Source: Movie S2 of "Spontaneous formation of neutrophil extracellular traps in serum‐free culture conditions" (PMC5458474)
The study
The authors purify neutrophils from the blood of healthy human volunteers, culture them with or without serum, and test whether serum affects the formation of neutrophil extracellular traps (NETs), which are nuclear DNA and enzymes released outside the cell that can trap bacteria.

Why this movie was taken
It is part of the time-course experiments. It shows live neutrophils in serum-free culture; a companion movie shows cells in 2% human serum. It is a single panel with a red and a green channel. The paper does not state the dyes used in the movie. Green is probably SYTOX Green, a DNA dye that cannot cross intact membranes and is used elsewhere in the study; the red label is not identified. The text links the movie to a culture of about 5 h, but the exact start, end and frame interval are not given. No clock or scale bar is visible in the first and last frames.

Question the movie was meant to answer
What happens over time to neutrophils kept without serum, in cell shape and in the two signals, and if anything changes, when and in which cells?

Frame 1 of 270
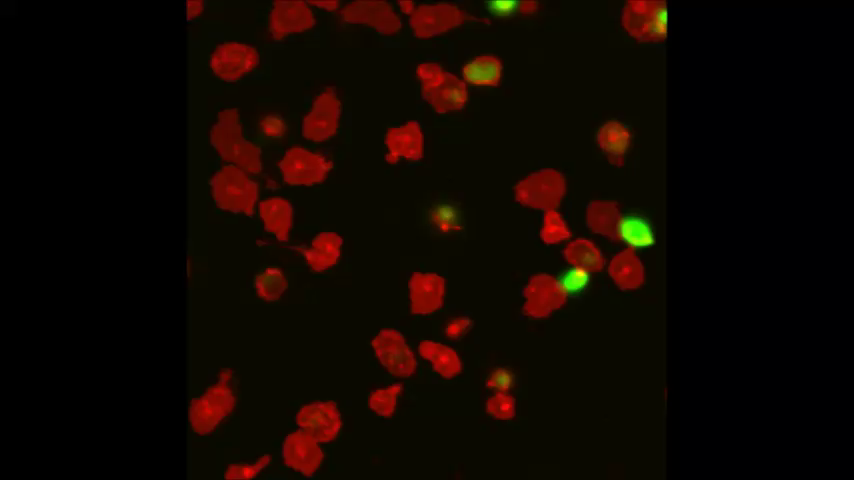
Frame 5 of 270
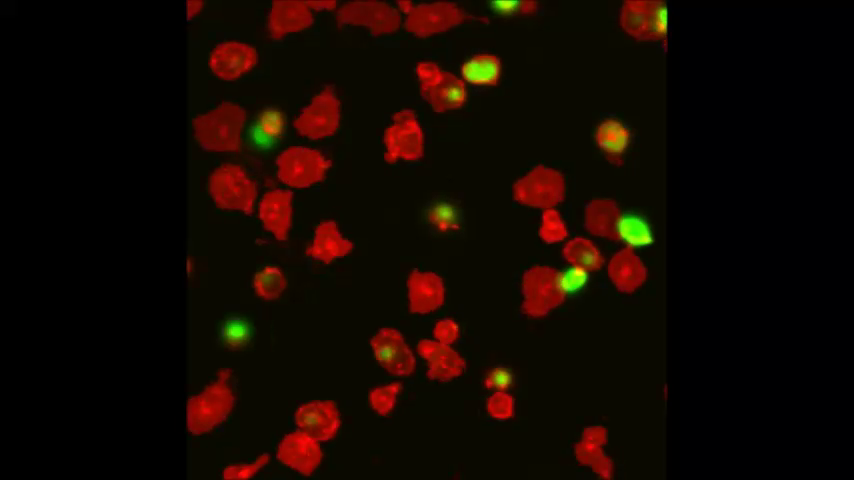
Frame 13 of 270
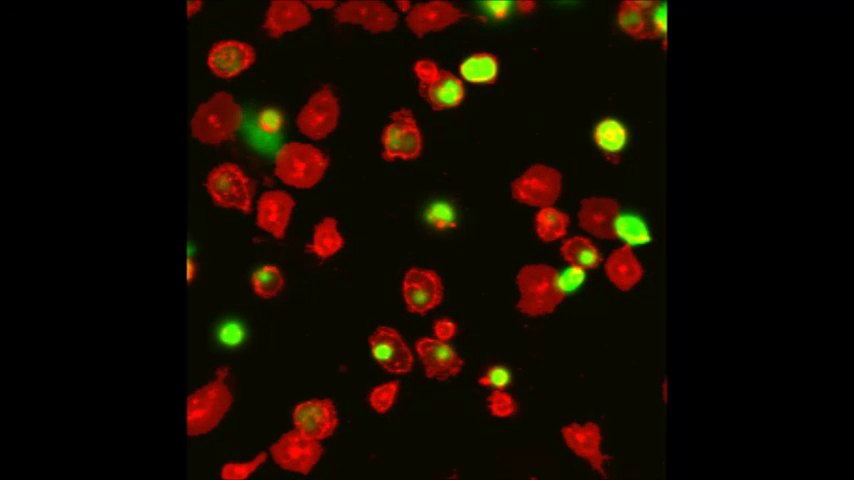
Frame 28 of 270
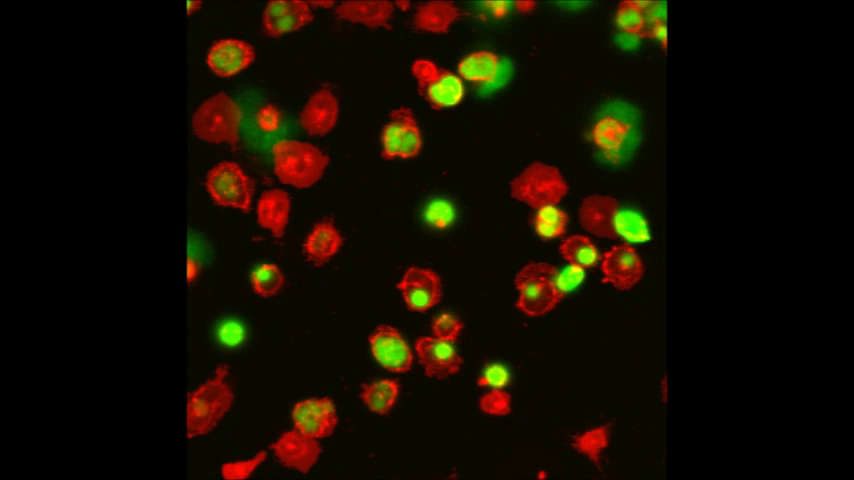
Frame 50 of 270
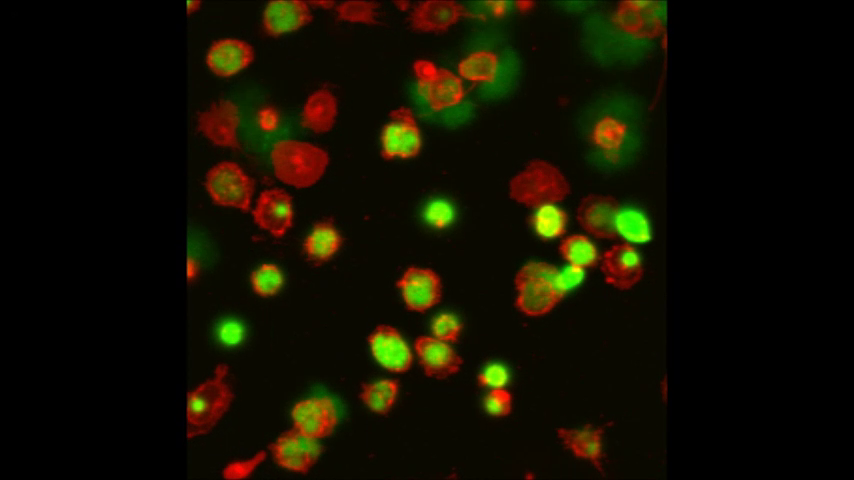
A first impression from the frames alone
Chromatin seems to expand into an intermediate membrane-lined compartment before reaching the rest of the cell. In the frames, the second label resolves into an outer rim plus an inner arc. The arc encloses a pale space much larger than the compact DNA ball inside it (frames 24-31). In the large flattened cell, DNA first fills only that lower space (frames 39-47). By frames 50-54 it extends into the other lobe and beyond, and the dividing line is still visible after the cell empties (frame 62 onward). The notes describe two barriers, nuclear envelope and plasma membrane. This pattern suggests a third stage: a ballooned nuclear envelope with chromatin shrunken inside, or a large vacuole. That is inference, because the second label is unidentified and the view is a projection.

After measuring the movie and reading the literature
DNA pauses at an inner boundary before spreading
In one of six measurable dying neutrophils kept without serum, a shrunken ball of DNA first swelled to fill a pre-existing inner zone, waited about ten frames, then spread into the rest of the cell; in a second cell the DNA stayed inside that zone to the end, and the other four do not show the middle step.

The tests that would identify the boundary (z-stacks, lamin/ER and plasma-membrane markers) cannot be run on this movie, and the three-step order appears in only one of six measurable cells. The claim is therefore narrower than the first reader's.

A neutrophil making a NET has to get its chromatin past the nuclear surface and the plasma membrane. The first reader suspected a stop in between. When the DNA dye enters, the red label, until then fairly even, resolves into an outer rim and an inner arc. The DNA is then a compact ball covering 14-33% of the area within the arc in six of six usable cells. The arc is thus there before DNA expands, and it stays in place in A, E and I.

Cell A, the large flattened one, shows the reported sequence. The ball bursts at frames 34-36 and DNA fills the inner zone for about ten frames while the upper lobe is at background. Within frames 48-50 the lobe rises from about 10 to 79 and inner signal dips. DNA appears outside 0-4 frames later depending on the region measured, so the last step is not securely separate. In E, with an equally wide outer zone, DNA fills about 90% of the inner area and remains there to frame 270. Against a general rule, B's outer zone brightens without a pause, C's and I's are not separable from the cell edge or outside, and J leaks outside without filling its outer zone. Thus: pause then spread 1 of 6, lasting containment 1 of 6, no middle step 4 of 6.

What the arc is remains untested. A thick-body edge is weakened in A, where the lobe carries nearly as much red while alive and as much DNA after crossing, but not in I or B. A ballooned nuclear envelope is weakened by a tight red peak at the ball edge in C, E, I and F, but A, B and G lack it and compression makes it soft. I favour a sheet of collapsed organelles, endomembrane or cortex, at about 45%.

In serum, one readable cell shows only a red ring hugging the growing DNA; that is not a control.

The source paper describes none of this in the text and figures opened. Neubert 2018 reports swelling, nuclear-envelope tearing and a short stop, but at the plasma membrane. What is left as new is a stop at an inner boundary in two cells. The most relevant imaging paper could not be opened, so absence from print is provisional.

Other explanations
1. Edge of the thick cell body against a thin lamella, or a plasma-membrane fold seen in projection: about 30%. For: widefield view; thin outer zones in B, C, I and J; J leaks outside without filling its outer zone; living red is higher in the inner zone in I (about 1.3-1.45 times) and in B (about 1.1-1.3). Against: in living A the inner/outer red is 133/123 at frames 12-13 (falling to 127/104 by frame 16, as the label changes), and after crossing the lobe of A is as green as the inner zone (about 70-84). Red may not report thickness, so this rival is weakened only in A.

2. Ballooned nuclear envelope with chromatin collapsed inside (first reader's main idea): about 18%. For: smooth closed outline, ball mostly off-centre, DNA fills this space; key cell A lacks a second rim at the ball. Against: tight red peak at the ball edge in C, E, I and F. In the serum cell the red edge moves with DNA, which fits an envelope but equally displaced cytoplasm.

3. Large vacuole: about 5%. DNA would have to enter its lumen; none is seen before dye entry.

4. Image artefact for the arc itself (bleed-through, compression, drift): about 2%. It is sharp where there is no green and fixed for tens of frames.

5. Applies to A's third step: lobe green could be extracellular DNA over the cell, or halo from the bright neighbour. Not excluded in a projection, and the 0-4 frame lag leaves room for it. Against: the green edge matches the outer rim at frames 49-51, and inner green dips as the lobe fills.

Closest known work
PMC6138659 (Neubert 2018; opened, passages): nearest. Same: chromatin swells, the lamin layer tears at the start of expansion, and a barrier briefly stops chromatin until it bursts. Differs: that barrier is the plasma membrane of a rounding, PMA-treated cell. Left as new: a stop at an inner boundary, inside a cell already open to the dye (A and E only).

PMC10418979 (Inozemtsev 2023; opened, passages): chromatin fills the whole available cell volume before release; fixed time points; no inner compartment in the passages read.

PMC11384698 (calpain-1/nesprin-1; opened, passages): nuclear-envelope proteins are lost and chromatin expands into the cytoplasm; no second inner boundary in the passages read.

PMC9907214 (review; opened, passages): nuclear envelope and plasma membrane as barriers.

PMC7502743 (Thiam reply; opened): mentions 13 ordered events; the main paper PMC7132277 was not available. PMC5423591 (opened, passages): nothing on this point found. PMC2063942 and PMC8499668 could not be opened. A description in these three is not excluded.

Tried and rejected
Watershed masks for 12 cells: unreliable for D, F, G, H (neighbour or split masks), not used for timing; L and M curves are contaminated or unstable. The half-max DNA area in A passes the inner area during the pause (1.17 at frame 40, 1.59 at 44) because the bright neighbour is included; hand-placed ROIs away from it were used instead, and they show the lobe at background. A's whole outer-zone mean is also raised early (25 at frame 34, 30 at 47) by neighbour halo and rim blur. Thickness test on living red: near 1.1 in A and E, higher in I and B, so not settled. Frame differences showed no frozen or spliced frames. Times are in frames because the interval is not stated.

